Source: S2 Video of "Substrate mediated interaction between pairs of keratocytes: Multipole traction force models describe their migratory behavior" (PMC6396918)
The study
The authors film pairs of epithelial keratocytes, cultured from molly fish (Poecilia sphenops) scales, crawling on flexible gelatin gels with fluorescent beads embedded at the surface. They calculate the forces each cell puts on the gel and compare cell paths with simple force models.

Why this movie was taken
It is one of three example pairs shown beside an isolated control cell. The movie is a computed plot, not a raw micrograph. Outlines are cell contours traced from Leica modulated contrast images; the gray grid is the calculation mesh; red arrows inside the cells are local traction, with length indicating magnitude. Traction is set to zero outside the cells. The separate red arrow at lower left is a force key (10^3 N/m2 in the figure) and the black bar a length scale (10 µm in the figure; presumably the same here). Images were taken every 10 s; the printed clock runs from 0 to 240 s. The gel stiffness for this pair is not stated.

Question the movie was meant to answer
How do the path, shape and traction pattern of each cell behave over time when two keratocytes are near each other?

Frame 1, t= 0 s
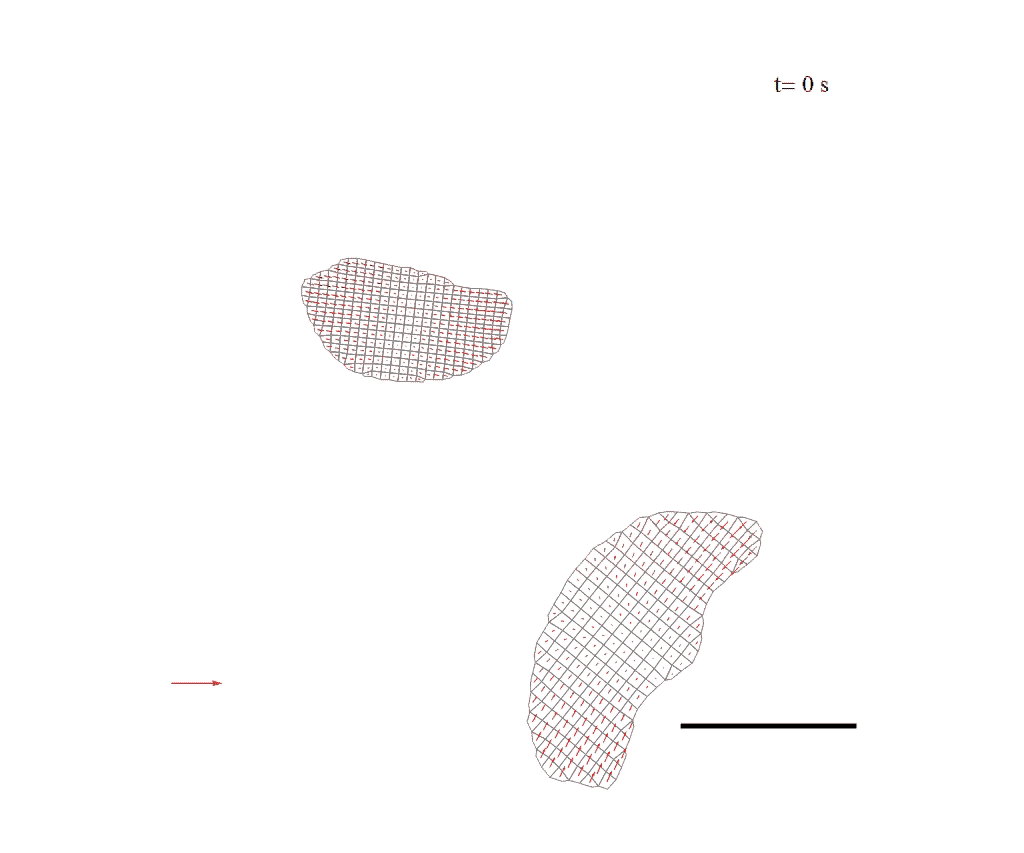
Each of these two keratocytes is a fast-gliding skin cell that, in a living fish, helps close wounds. Known biology: actin polymerises along the broad front of the lamellipodium and pushes the membrane forward, while adhesions couple the network to the gel. Myosin II contracts actin bundles across the rear and cell body, pulling the two flanks inward and helping retract the back. Neighbours could influence each other through gel deformation or, if they meet, through contact; the movie tests whether proximity alters path, shape or traction.

Both cells already look polarised. The smaller has a rounded edge opposite a flatter one, and the larger is a crescent with a concave rear, so their presumed fronts face into the space between them and their paths would probably converge. They are not touching; the gap is roughly 12 µm if the bar is 10 µm, about the smaller cell's width. In both, traction is strongest in the two lateral flanks and weak in the middle, aligned mostly along the long axis. Where direction is readable, it points inward: a contractile pinch across the presumed direction of travel, as in solitary keratocytes. Motion itself cannot be judged yet, and forces transmitted through the gel between them are not displayed, because traction is set to zero outside the cells.

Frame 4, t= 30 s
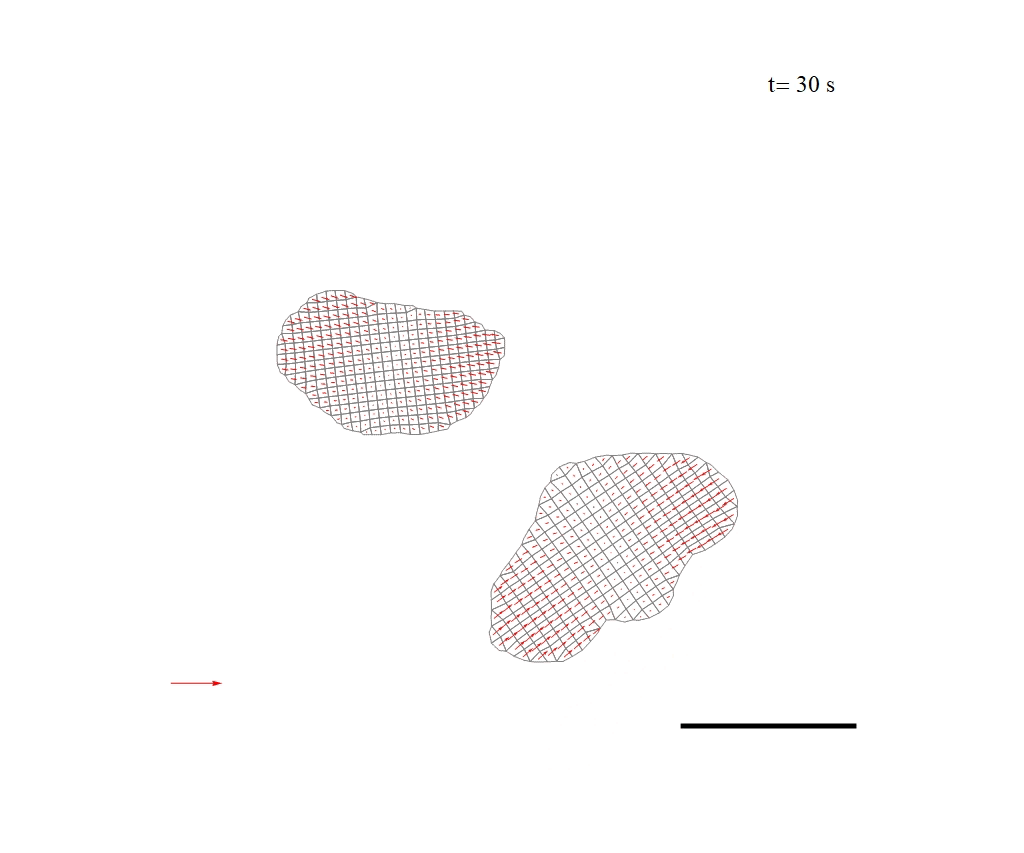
The two cells are now clearly converging, each led by its presumed front, and the gap between them has roughly halved to about 6 µm without contact. Actin polymerisation probably drives this advance, with contraction helping draw the rear along. The larger cell is faster, its middle gliding about 5 µm in 30 s, against about 2.5 µm for the smaller.

The larger cell is also turning. Its flank farther from the smaller cell sweeps forward steadily by about 7 µm, while the opposite flank shifts far less, so the long axis swings by some 20° and the cell becomes more compact. Its front edge dents and refills, so that change of outline may be transient. The smaller cell's front outruns its rear, deepening the cell slightly.

Both keep their two-flank traction pattern, and the larger cell's force axis rotates with its body. Contraction thus stays tied to cell polarity. Gel-borne influence could contribute to the turn, but solitary keratocytes also turn spontaneously.

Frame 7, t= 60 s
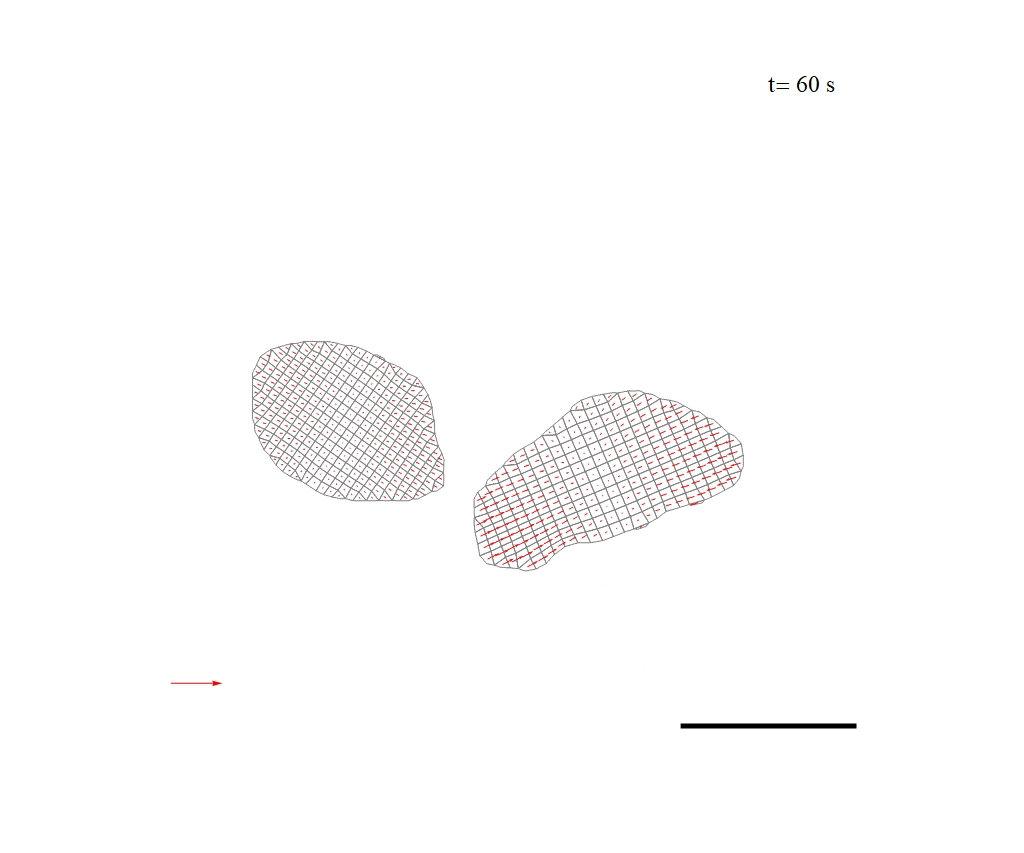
The two keratocytes are turning from a collision course onto paths that could pass side by side. Each turns because the flank nearest its neighbour sweeps forward faster than the outer one: roughly 9 versus 2 µm in the smaller cell, 6 versus 2–3 µm in the larger. The long axes swing in the same sense, by about 35° and 15°, so both fronts now point less toward the other cell. The smaller cell speeds up to match the larger, both covering about 4 µm. The traced outlines still do not touch, although the gap has shrunk to about 2 µm.

Traction in the smaller cell falls to about half by 60 s, perhaps because contraction or grip on the gel weakens. The larger cell keeps strong, inward-pulling flanks, and its force axis again follows its body. In solitary keratocytes, left–right differences in traction, thought to come from uneven stress-fibre contraction, accompany turning (PMC12582641). Strain in the gel could bias such differences here, but two spontaneous turns remain possible, and contact is not needed to explain them.

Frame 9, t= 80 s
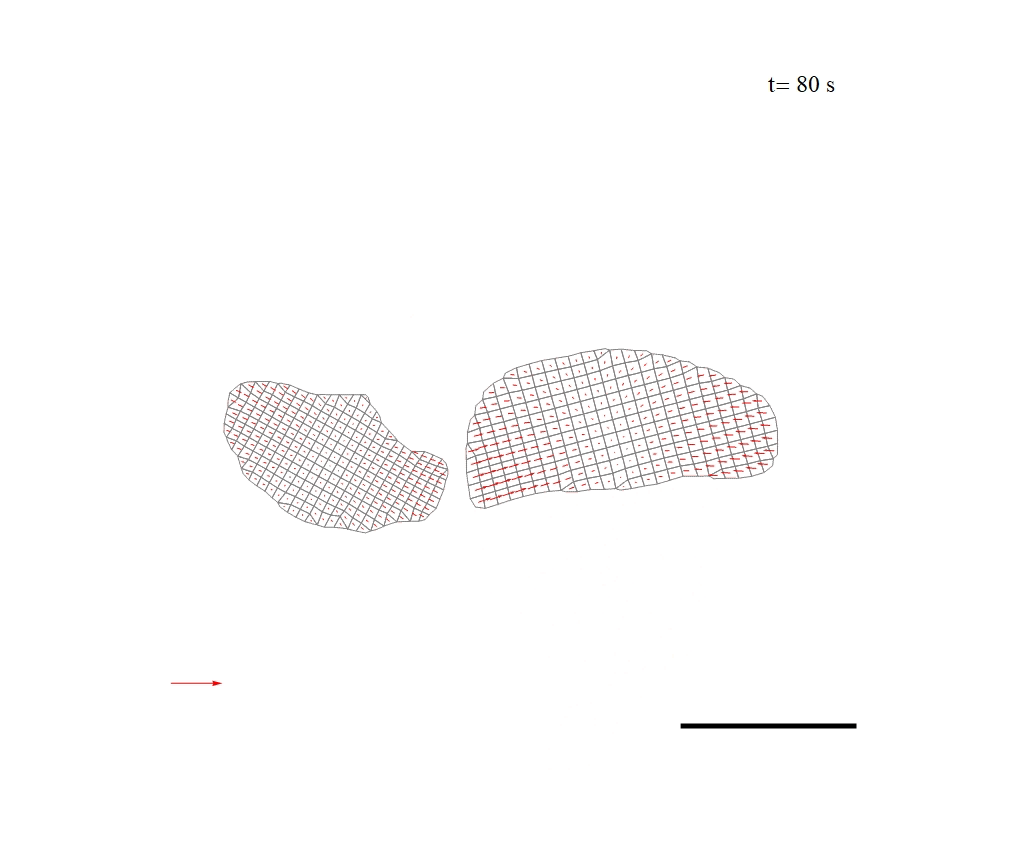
The two keratocytes are now sliding past each other flank to flank in nearly opposite directions, as their turns suggested. The gap narrows to under 1 µm and stays about that size. Contact is not seen, though a very thin lamellipodium could escape the tracing.

The larger cell keeps turning: its near flank again outpaces the outer one (about 4 versus 1 µm), its long axis swings another 15° or so, and its front refills into a broad fan about 18 µm wide. Its strong inward pinch reorients with the body.

The smaller cell's near flank no longer leads. It advances at first, then nearly stalls, while the adjacent rear edge retracts, leaving a blunt lobe beside the neighbour. The cell becomes shallower because its rear retracts faster than its front advances. Persistent adhesion probably holds the lobe against contraction, but its traction stays modest, so drag from the neighbour is not demonstrated; uneven rear release, known in solitary keratocytes, could suffice.

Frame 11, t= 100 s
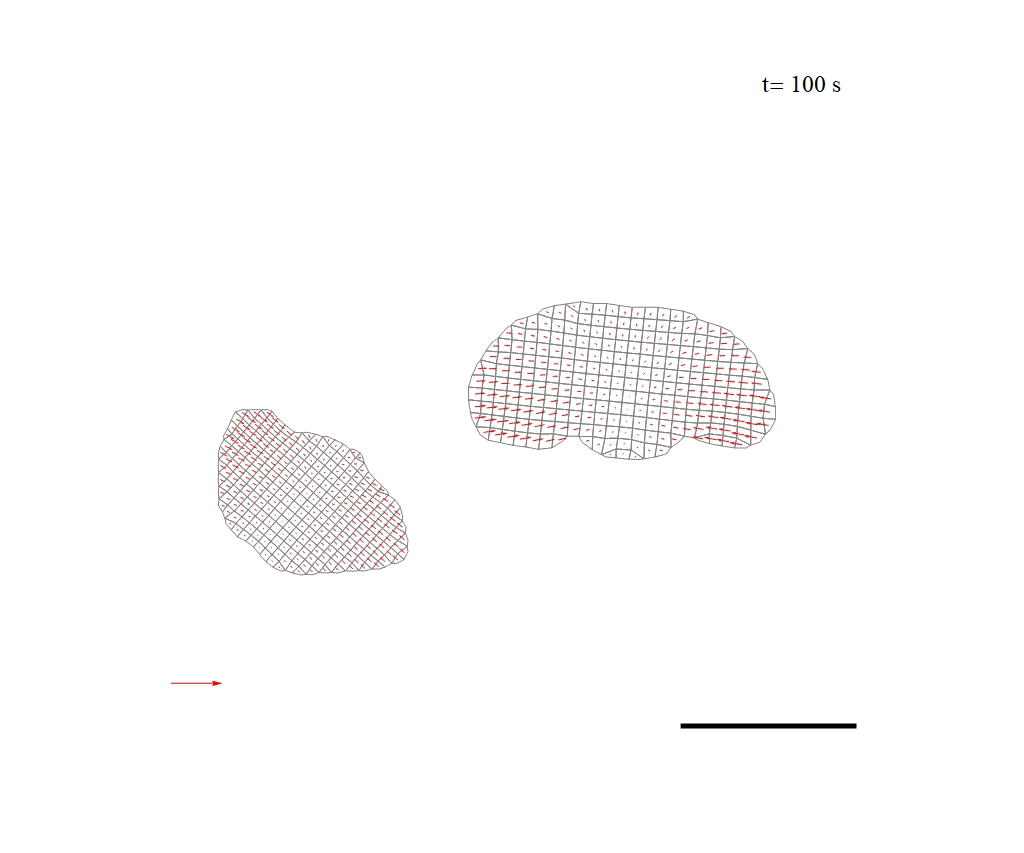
The two keratocytes are separating after their pass, as adhesions holding their neighbouring flanks probably let go. The gap is still under 2 µm at 90 s, then jumps to about 6 µm by 100 s. In the smaller cell, the lobe beside the neighbour hardly moves at first, then retracts into a smooth flank while that flank's front resumes advancing. This supports the idea of lingering adhesion.

The larger cell's near rear corner also lags, then moves forward nearly 3 µm within the same final 10 s. Its long axis swings by roughly 15–20°, and the smaller cell turns in the same sense. A rounded bulge now sits between the larger cell's two rear lobes, probably the cell body.

The larger cell pulls a little harder in both flanks at 90 s, most in its outer one, and eases back by 100 s as its corner moves. In the smaller cell, peak traction about doubles in the outer flank but stays flat at the lobe beside the neighbour, so the lobe's release is not preceded by a local surge. The shared timing of release would fit mechanical coupling through the gel or an untraced contact, but ordinary, independent rear release could coincide at this sampling rate.

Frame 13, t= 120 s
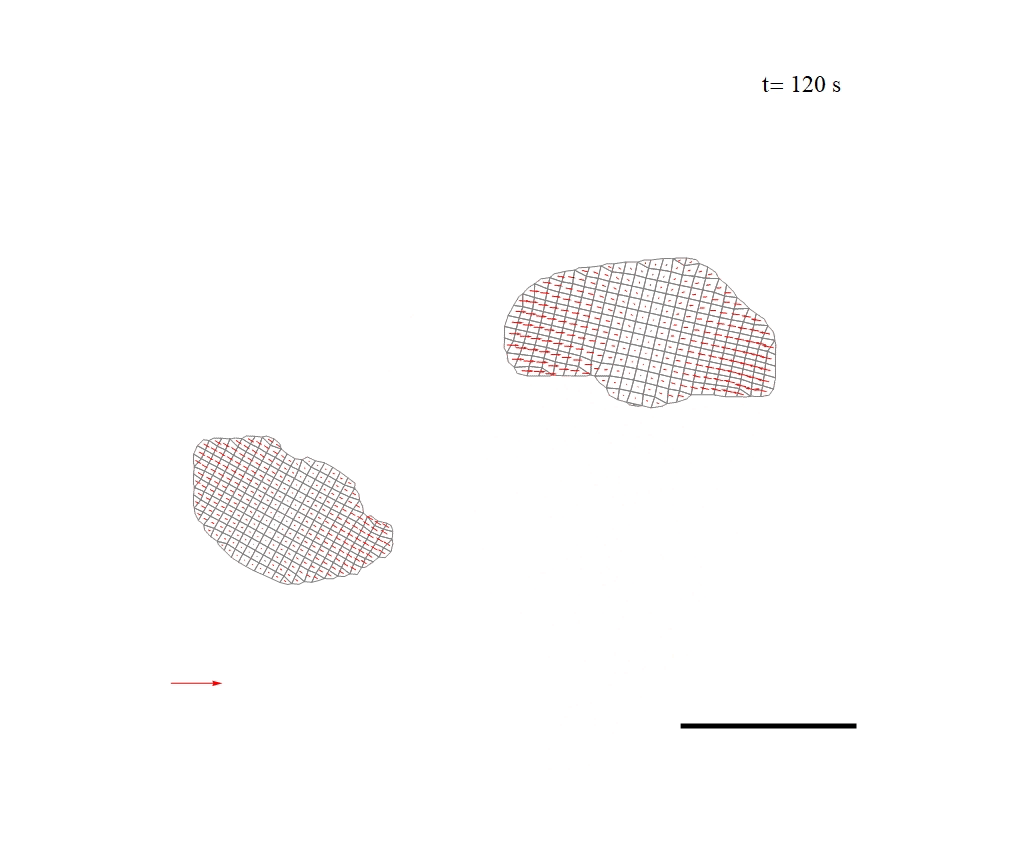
The two keratocytes are moving apart freely, each powered by its own front and rear: the gap widens from about 6 to 11 µm. Their turns now diverge. The larger cell keeps turning in the same sense by roughly 8°, as its near rear lobe advances about 4 µm against 3 µm for the outer one. This near flank also draws inward, narrowing the cell by some 2 µm.

The smaller cell instead reverses its turn, by about 10–15°. Its outer flank juts forward some 2 µm while its mid-front stalls as the rear closes in. By 120 s that front has refilled, the outer flank has eased back slightly, and a short tail trails at the near flank, probably held by slow-releasing adhesions.

Both cells retain the two-flank pinch, weaker in the smaller. Opposite turns at growing distance argue against one shared influence still steering both, and suit internal left–right asymmetries, though lasting effects of the encounter remain possible.

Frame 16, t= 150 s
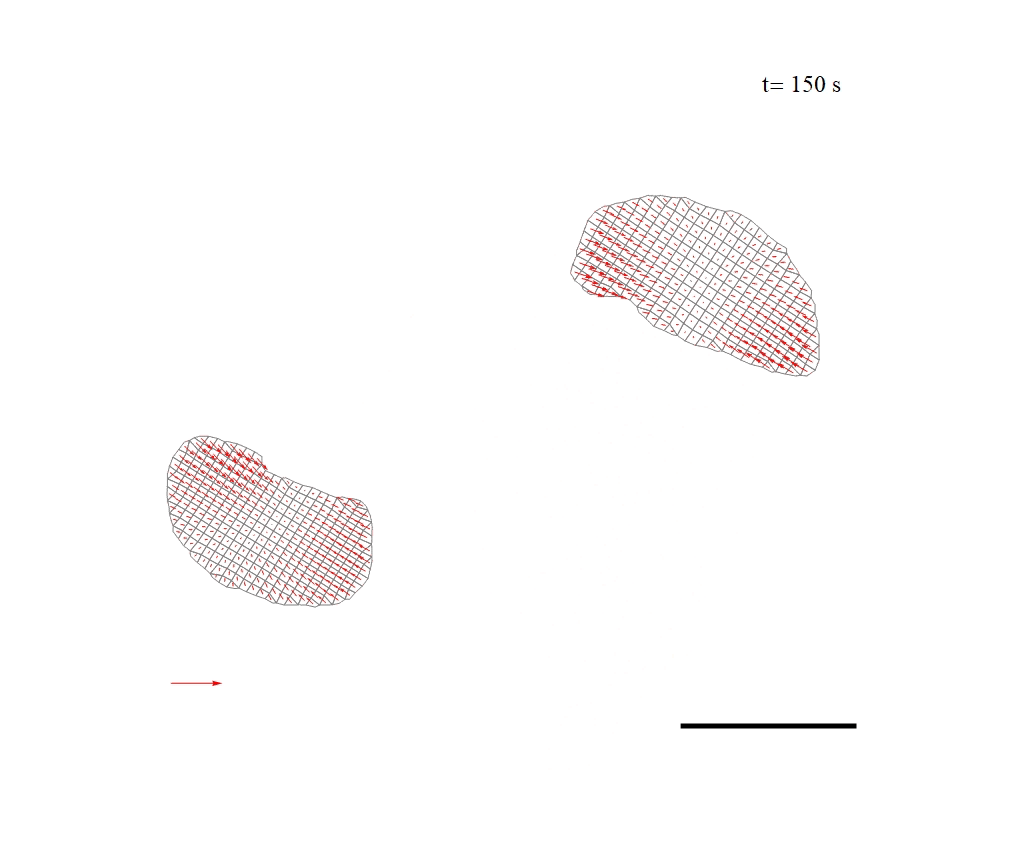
Both keratocytes end this interval pulling harder on the gel as they glide apart, the gap growing from about 11 to 17 µm. The larger cell first stretches by some 1.5 µm along its long axis by 140 s, then shortens again by 150 s as inward traction builds at both rear flanks. That pairing suggests stronger myosin contraction against firm adhesions. Its near flank still outpaces the outer one (about 5 versus 3 µm), turning it another 20° or so, while its rear bulge flattens as the rear is drawn forward.

The smaller cell's middle advances only about 1.5 µm, with little clear turning, and its footprint regains roughly a sixth of its area because the front moves on while much of the rear stays put. Its near-flank tail is absorbed into a broad, rounded flank. Its outer rear lobe lags, and traction concentrates there from about 140 s, probably because persistent adhesions resist contraction.

The rise at wide separation shows that traction can strengthen without close proximity. Its near-simultaneous timing need not mean communication; coincidence or a shared reconstruction error could also explain it.

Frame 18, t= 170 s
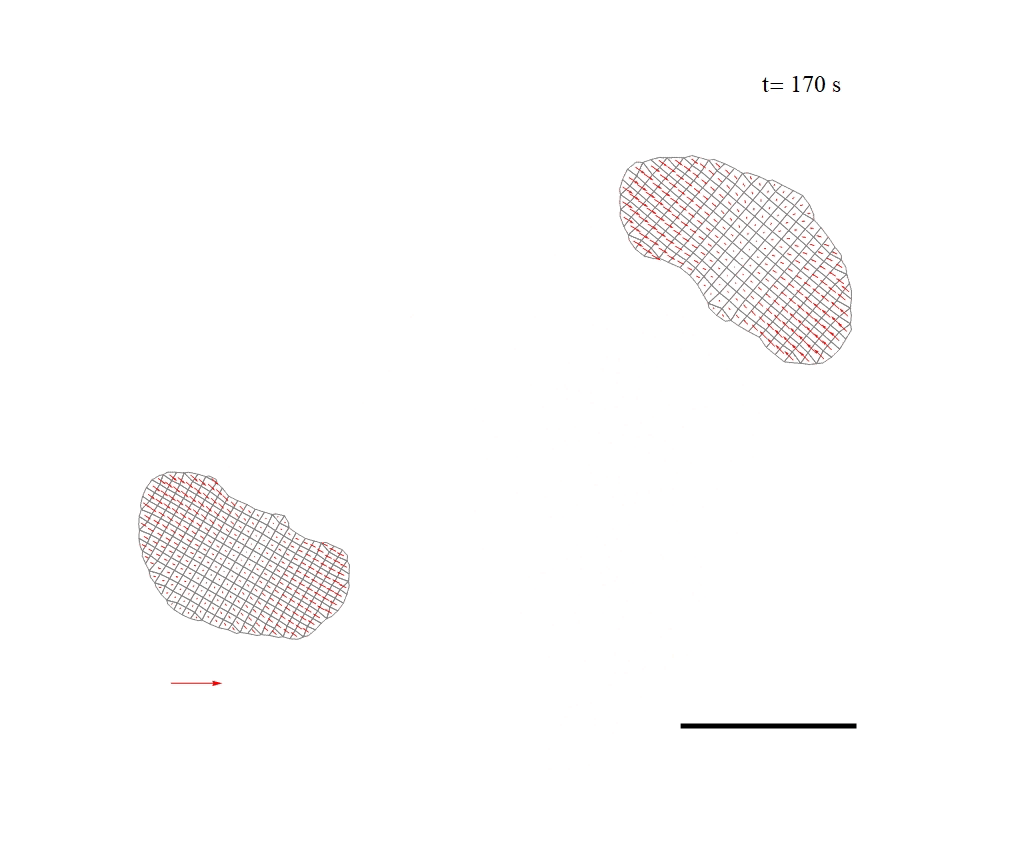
Both keratocytes go through a brief pulse of stronger pull, then relax, while they keep gliding about 2.5 µm each and their gap grows from 17 to 24 µm, most of it by 160 s. The rise noted at 150 s peaks at 160 s, with inward traction crowded into both rear flanks of each cell; by 170 s it has fallen back near its earlier level and is spread across the flanks again.

In the smaller cell, the lagging outer rear lobe moves faster as traction falls, so adhesions there may be slipping or letting go. The cell barely turns overall.

The larger cell behaves differently: its near rear corner sweeps forward by roughly 3–4 µm while traction is rising, and it hardly moves during the drop. High traction therefore does not mean this flank is firmly anchored. The sweep turns the cell another 10° or so, mostly before 160 s.

Both cells peaking and falling together while this far apart strengthens the suspicion of frame-to-frame reconstruction variation, though chance contractile pulses remain possible.

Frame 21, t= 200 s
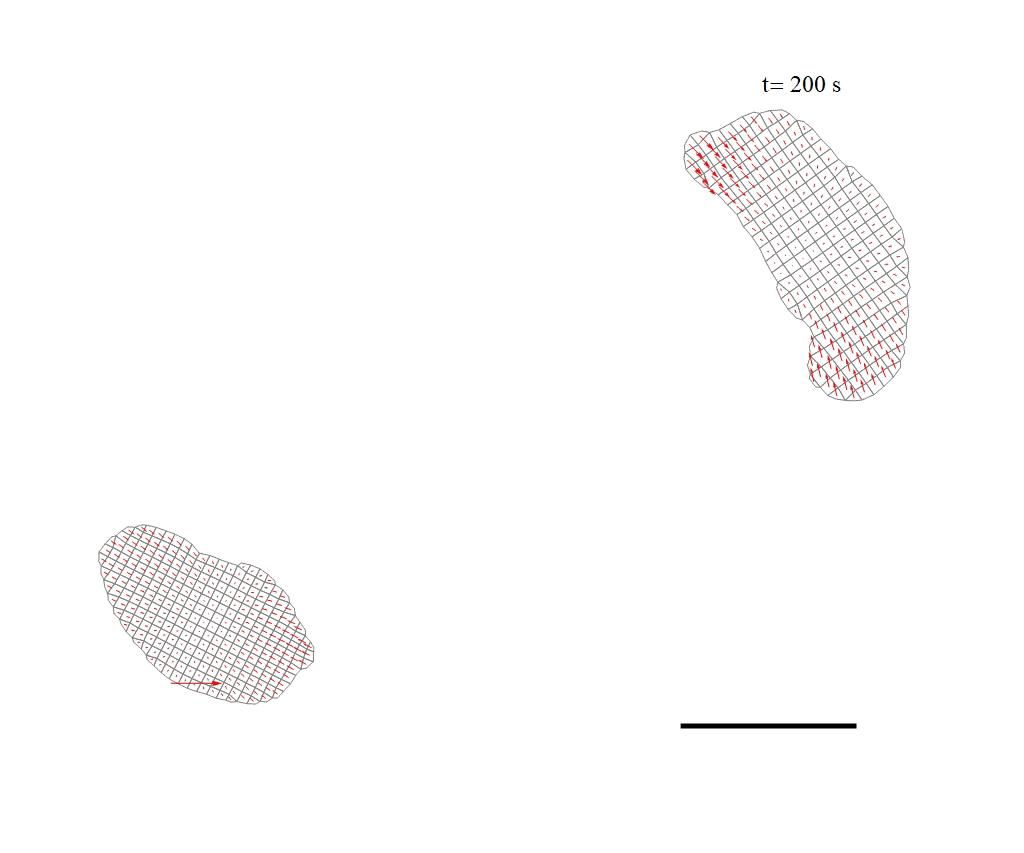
The larger keratocyte narrows its pull onto a shrinking rear corner as the gap to its neighbour grows from about 24 to 32 µm. It stretches by about 2 µm, mostly by 190 s, and turns another 20° or so as its outer flank spreads sideways. Its near flank then shrinks to a small trailing knob, where the strongest inward traction gathers by 200 s. Myosin is probably pulling this rear corner against a shrinking patch of adhesions. Summed over the whole cell, traction rises only slightly, so this is mainly a redistribution.

The smaller cell steps its flanks in turn: the near one moves about 3 µm by 180 s while the outer one lags, then the outer one catches up. Its axis tips about 10° and swings back. Oscillating rear retraction is known in solitary keratocytes (PMC3086868) and needs no neighbour, but a single cycle cannot establish an oscillation here.

Traction stays weaker in the smaller cell, yet both cells dip at 190 s and recover by 200 s. The concentration in the knob is local to the larger cell, but the shared dip means that the two traction levels cannot be called independent, and a reconstruction error affecting both remains possible.

